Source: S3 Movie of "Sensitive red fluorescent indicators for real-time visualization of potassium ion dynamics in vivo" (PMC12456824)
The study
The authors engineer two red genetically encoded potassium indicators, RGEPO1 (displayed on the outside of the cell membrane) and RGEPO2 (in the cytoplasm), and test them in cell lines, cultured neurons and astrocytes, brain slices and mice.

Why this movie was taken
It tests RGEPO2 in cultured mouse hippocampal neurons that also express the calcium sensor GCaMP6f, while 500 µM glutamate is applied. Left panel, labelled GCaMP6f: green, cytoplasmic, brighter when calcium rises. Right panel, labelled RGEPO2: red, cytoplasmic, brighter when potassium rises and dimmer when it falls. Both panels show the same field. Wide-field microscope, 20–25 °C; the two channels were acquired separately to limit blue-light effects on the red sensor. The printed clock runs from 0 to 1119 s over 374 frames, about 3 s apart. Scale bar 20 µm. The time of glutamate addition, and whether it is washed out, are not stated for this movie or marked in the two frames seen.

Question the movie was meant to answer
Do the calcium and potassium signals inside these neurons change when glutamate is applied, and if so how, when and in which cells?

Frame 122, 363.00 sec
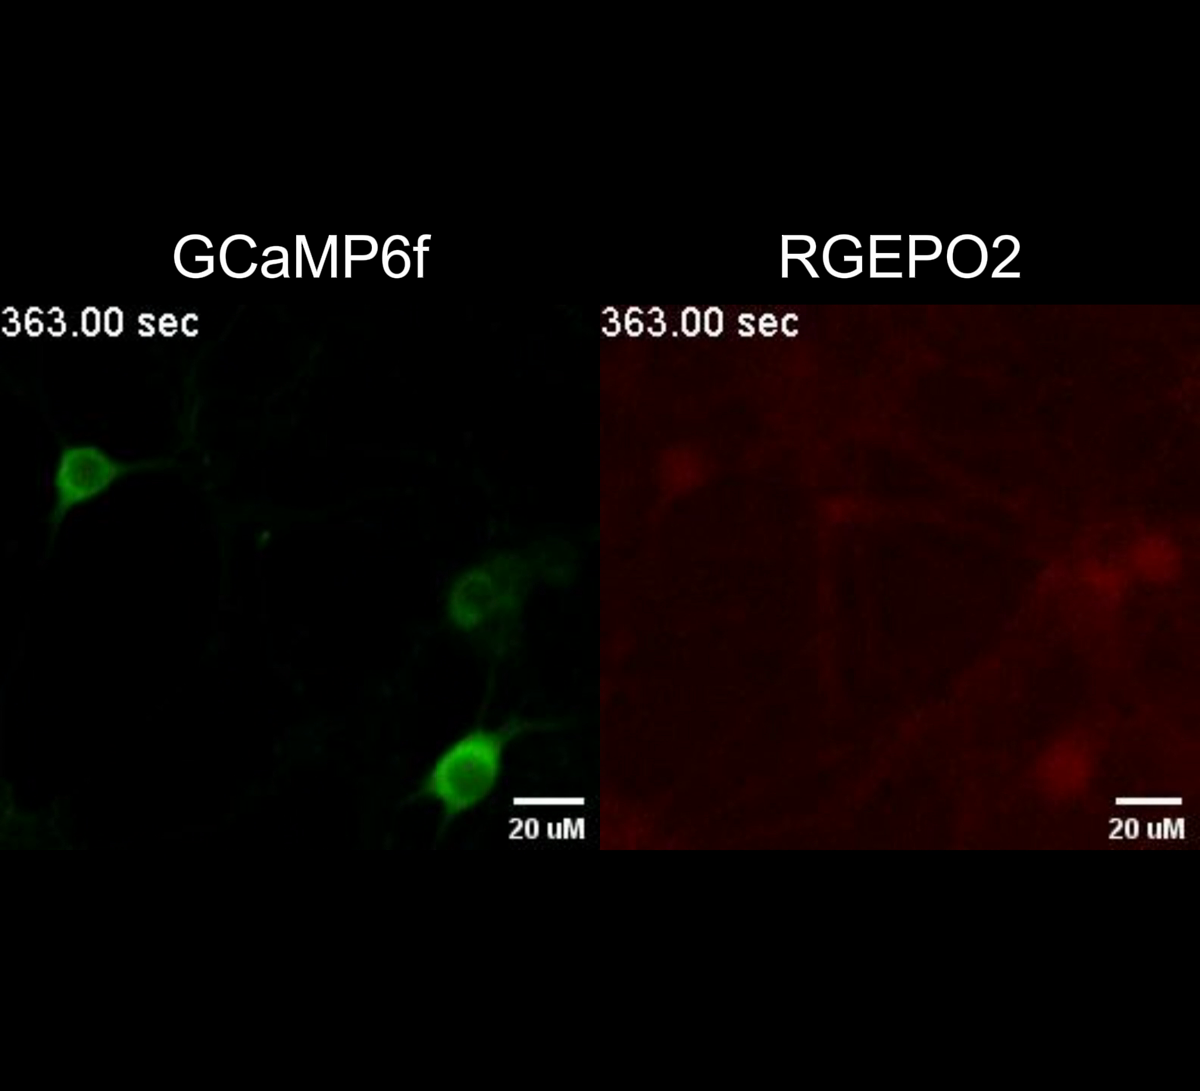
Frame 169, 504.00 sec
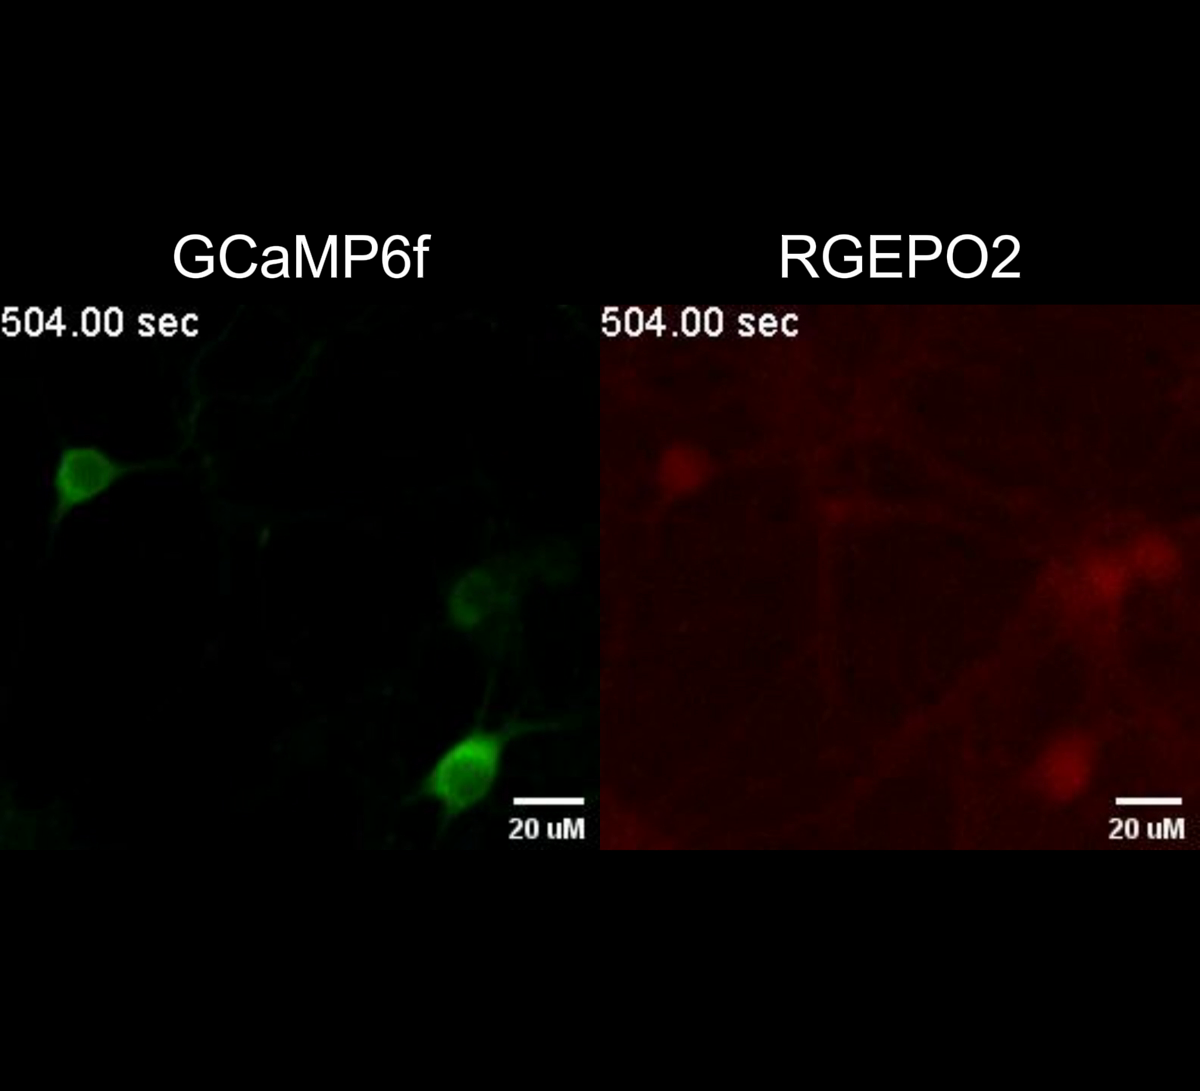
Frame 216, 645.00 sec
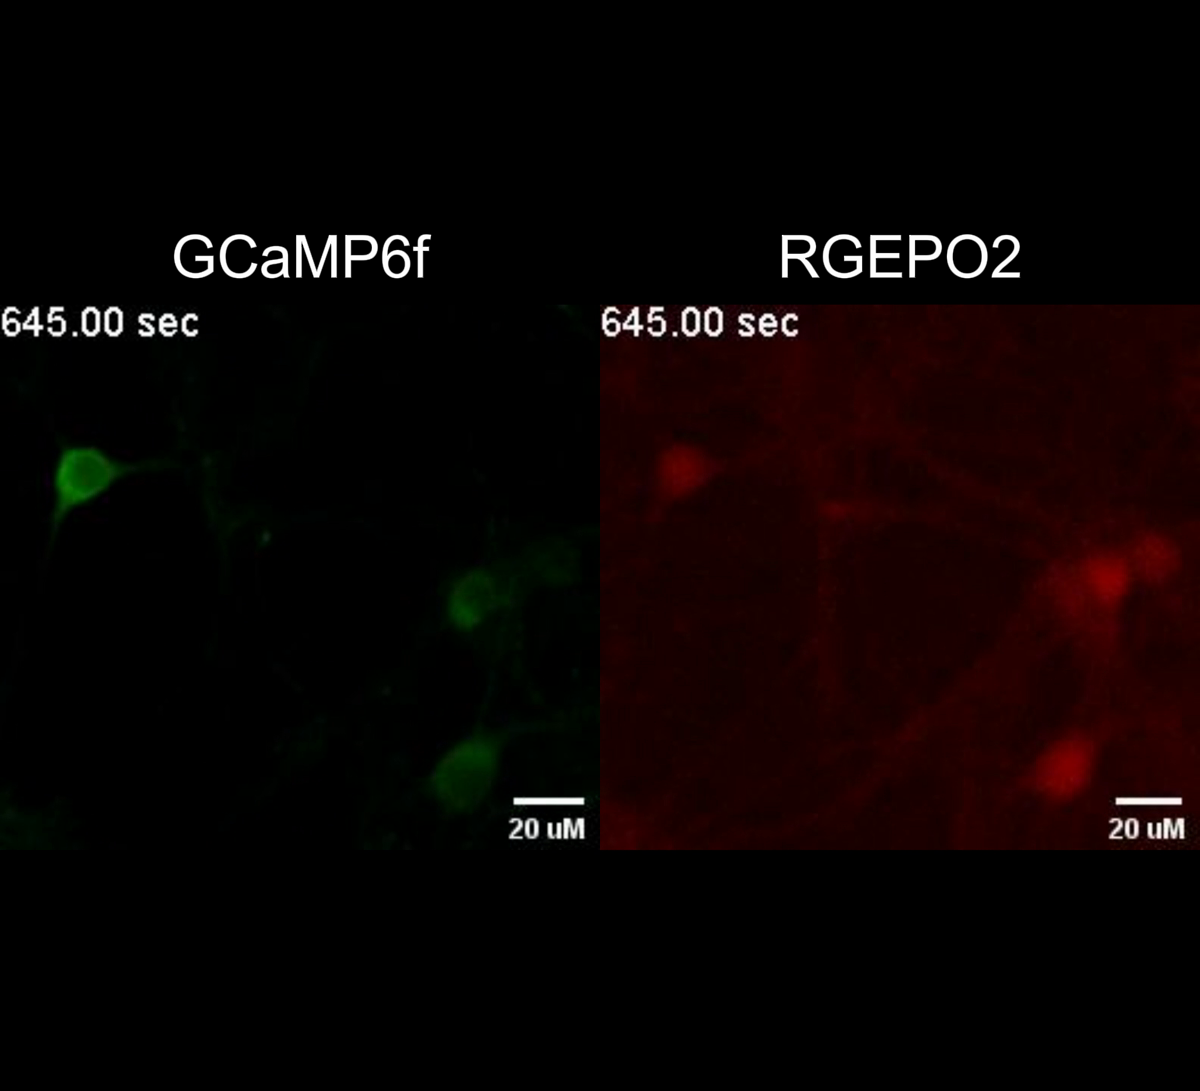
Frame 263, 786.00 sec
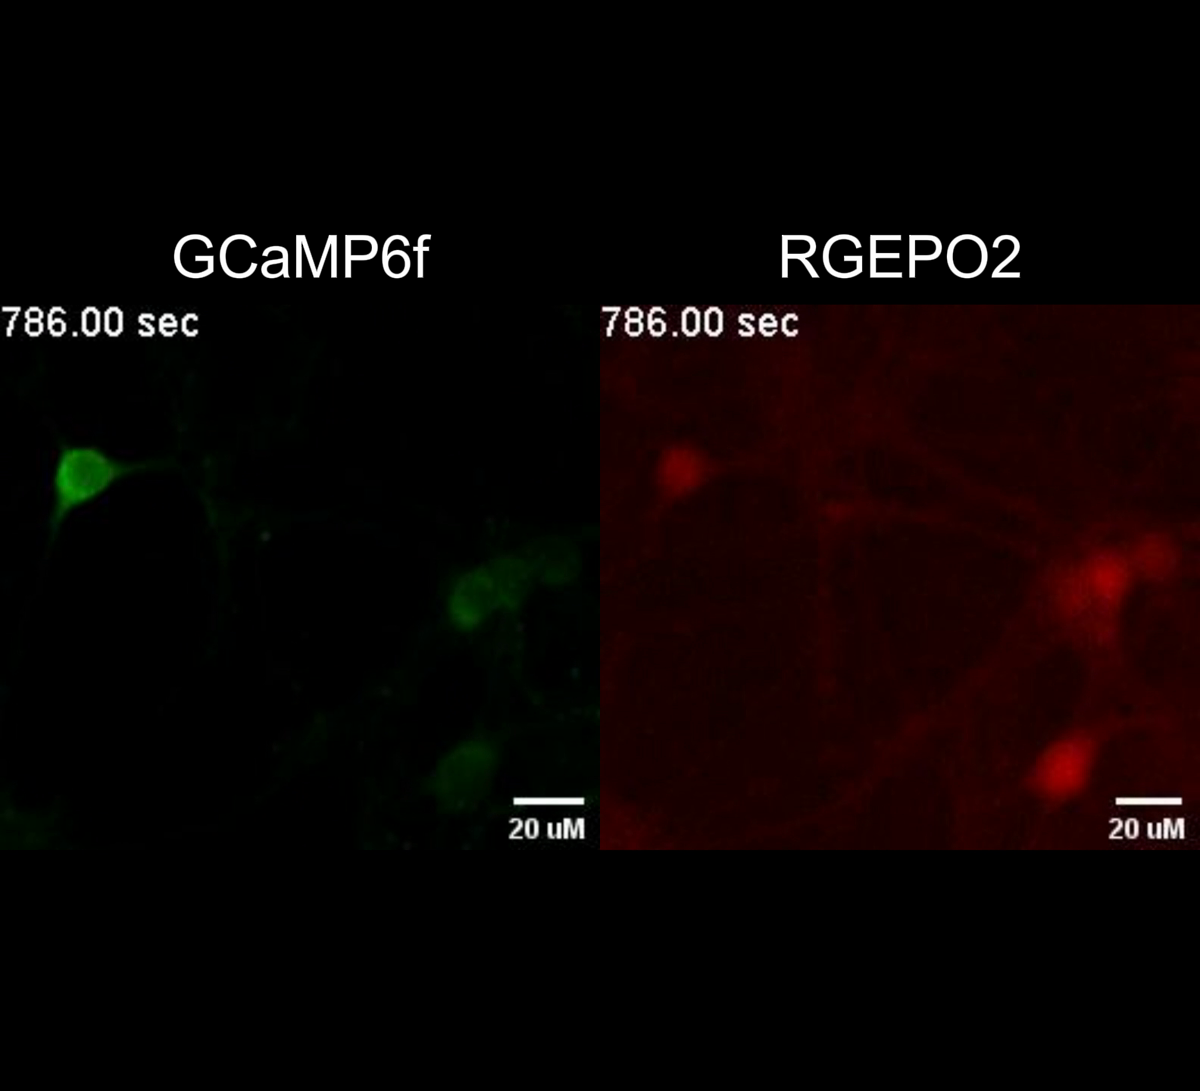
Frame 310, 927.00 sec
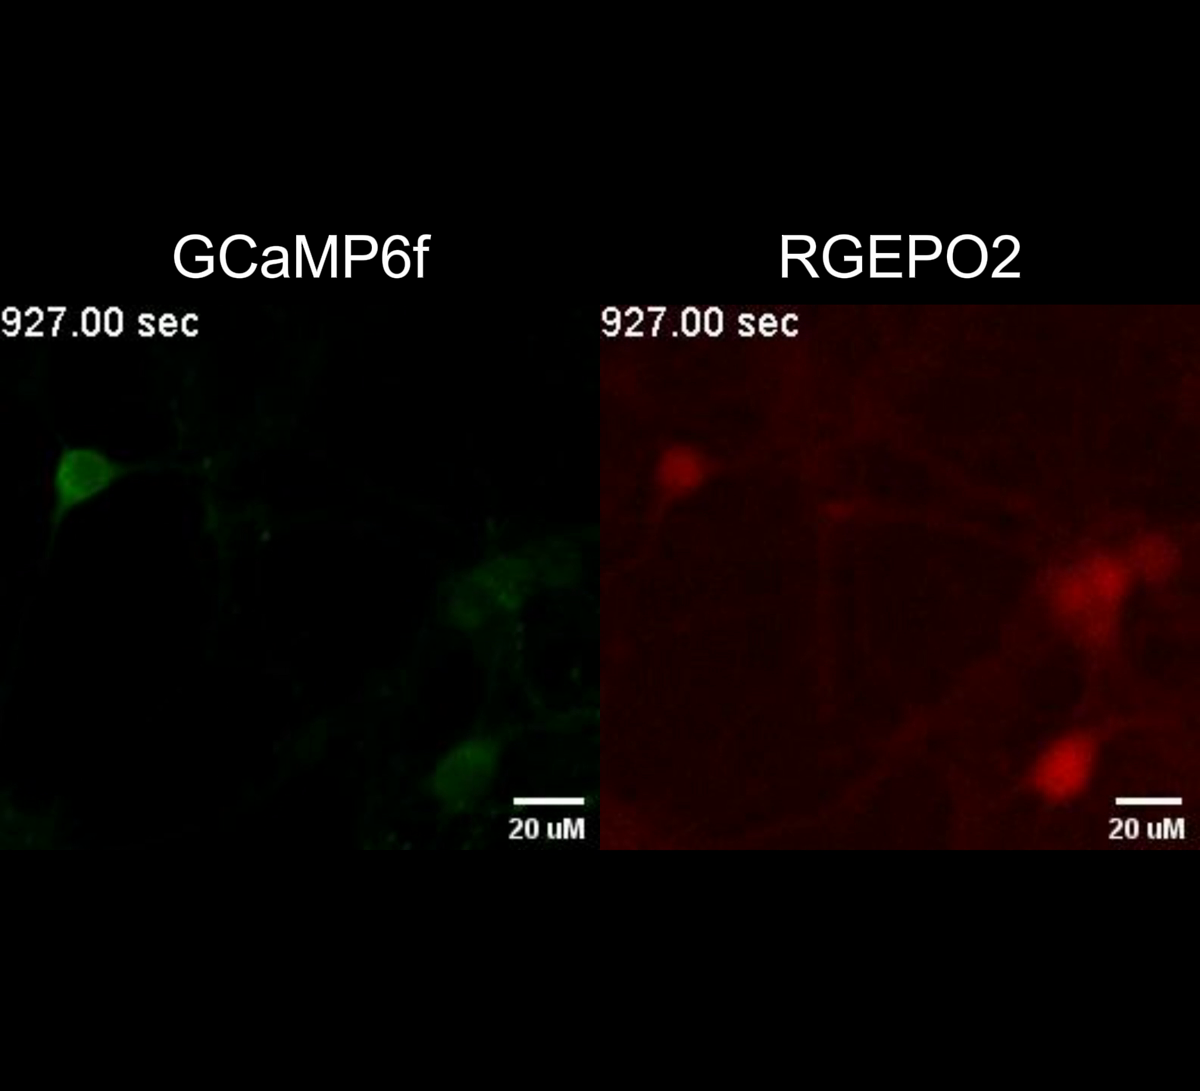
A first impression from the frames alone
Each cell's RGEPO2 refilling seems to speed up or finish when its own calcium plateau ends. Seen: the paler soma loses its calcium first and regains RGEPO2 first. The lower neuron holds calcium until about 528-576 s; its RGEPO2 gains about 7 points from 363 to 504 s, but about 14 points in each of the next two equal intervals. The left clustered soma keeps a bright GCaMP6f ring to 786 s and has lost it by about 798-861 s, when that part of the cluster visibly brightens in RGEPO2. The isolated neuron never fully clears calcium and ends among the lowest in RGEPO2. Known: lingering calcium can hold potassium channels open, and both calcium clearance and Na+/K+ pumping need ATP and a sodium gradient. Inference: one per-cell switch, such as repolarization, restored ATP, sodium removal or pH recovery, may end the plateau and release potassium refilling. Against a strict rule, refilling starts before the lower neuron's plateau ends, and the lower neuron overtakes cells that cleared calcium earlier. The notes describe each recovery but do not test this link.

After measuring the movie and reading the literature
Potassium refilling does not wait for calcium plateau
After a glutamate pulse, only one of six neurons sped up its potassium-sensor recovery near the end of its own calcium plateau, and it did so about a minute before calcium was half gone, so the proposed rule does not hold across this field of cells.

After glutamate, calcium floods these neurons and the potassium signal collapses. The first reader proposed that each neuron refills faster, or finishes, when its own calcium plateau ends. Voltage, sodium, ATP and pH were not recorded, so no cause can be tested here, and the timing test that can be run across the six S3 cells is null.

One of six cells fits. The lower neuron doubles its RGEPO2 refilling speed at 489-495 s, 90 % interval 474-507 s, for every ROI size and background tried. Its calcium has lost 15 % at 513 s and half at 555 s, and undoing GCaMP6f saturation with an assumed response curve barely moves these times. So here refilling accelerates before calcium falls, not after.

The other cells do not show this acceleration. The left soma brightens in a straight line through its supposed switch. The bottom soma clears calcium early but refills slowly. The top-right soma refills steadily through the end of its calcium tail, then loses signal as calcium transients return. The isolated soma refills with calcium still raised. The pale soma refills first, but its calcium has no clear end.

Calcium and the potassium signal are still coupled. At 171 s calcium re-rises in six of six cells and RGEPO2 drops in six of six, 17 % on average; among 284 later windows all six cells fell together once, with a worst mean fall of 2 %.

In the high-potassium movie the RGEPO2 turn precedes calcium half-end in five of five ROIs, in a similar order (rho 0.70-1.00, p 0.008-0.117). This is weaker than it looks: the analyses are not independent, the lead over the first 15 % of the calcium fall is small and sometimes absent, and calcium around each cell has the same order as in it. It cannot show that each cell follows its own calcium.

A shared recovery of membrane potential, sodium gradient and pumping fits best, but is inferred. Regional mixing with chance, and pH recovery, remain serious rivals: RGEPO2 is pH-sensitive and the S3 dips are deeper than the paper's average. A calcium plateau that blocks refilling fits poorly, since potassium turns first.

The paper plots averages only; after KCl, mean calcium returns to baseline with RGEPO2 still low. The nearest study opened shows slow neuronal potassium recovery but images calcium in separate cultures. What is left is a same-cell timing lead resting on one glutamate neuron, of modest interest.

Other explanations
1. No cell-specific link; chance in one cell plus regional or optically mixed calcium (about 30 %). For: S3 null; S4 ring calcium has the same order as cell calcium; the ring's RGEPO2 turn runs in the opposite order (rho -0.90 with calcium end), so ring subtraction may help create the S4 order. Against: raw and far-background S4 traces also give rho 0.70-1.00; the S3 lower neuron lies apart from the cluster.
2. pH recovery (about 25 %). For: RGEPO2 pKa 7.82 with K+ and 8.55 without; authors call it sensitive to physiological pH (Fig 3). In PMC11178854 pH recovers before the K+ minimum. S3 dips of -74 to -92 % far exceed the paper's mean -48 %; acid quench or a display black level could do this. Against: GINKO2 has a similar KCl time course (S25), though this does not exclude pH.
3. Calcium plateau holds K+ channels open and blocks refilling (about 3 %). Against: RGEPO2 turns first; bottom clears early and refills slowly. It may still act in the brief 171 s dip.
4. Imaging artefact (about 2 %). Drift zero, background flat, no red jump at the calcium peak. Direct Ca2+ effect is -3 to -6 % up to 1.07 mM (S14), although the ion-panel text gives +72.7 % at high Ca2+.

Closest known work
Nearest opened: PMC11178854 (passages). Same: slow intracellular K+ fall and recovery in cultured neurons after intense activity with calcium; K+ keeps falling into washout while pH recovers. Differs: bicuculline, not glutamate overload; calcium and K+ in separate cultures; no plateau end.
PMC12456824 (source, opened): same recordings, averages only.
PMC6315034 (passages): stimulating Na+/K+-ATPase and Na+/Ca2+ exchange speeds calcium extrusion and protects from glutamate; no K+ imaging in the passages read.
PMC10417153 (passages): pump, exchanger and NMDA receptor interact in calcium overload; no K+ imaging in the passages read.
PMC4740490 (abstract opening only): cell-to-cell variety of ATP recovery after glutamate.
Ehinger et al. (GEPII, NMDA, cerebellar granule neurons), cited by the source, was not found open and not read.
Left as new: same-cell timing of K+ refilling against calcium clearance, in 1 S3 neuron and, less surely, 5 S4 ROIs.

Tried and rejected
Cell-by-cell rank test in S3: null. Within-cell slope versus calcium: opposite signs (pale +0.75, bottom -0.46, lower +0.06). Step in the left soma: absent. Late transient load versus slope: topR and pale fit, iso does not. First S4 pass had two ROIs in one bright soma; merged to five. Small raw S4 ROIs did not reach p<0.05 (0.067-0.117). Surrounding-ring control: ring calcium order identical to cells, ring RGEPO2 order reversed, which weakens the ring-subtracted S4 result. GCaMP saturation as the cause of the lead: Hill inversion moved the half-ends by at most 17 s, not removing the lead. Lower neuron calcium knee: not identifiable. Its fast flicker correlates 0.57-0.86 with other cells, so it is not private firing.

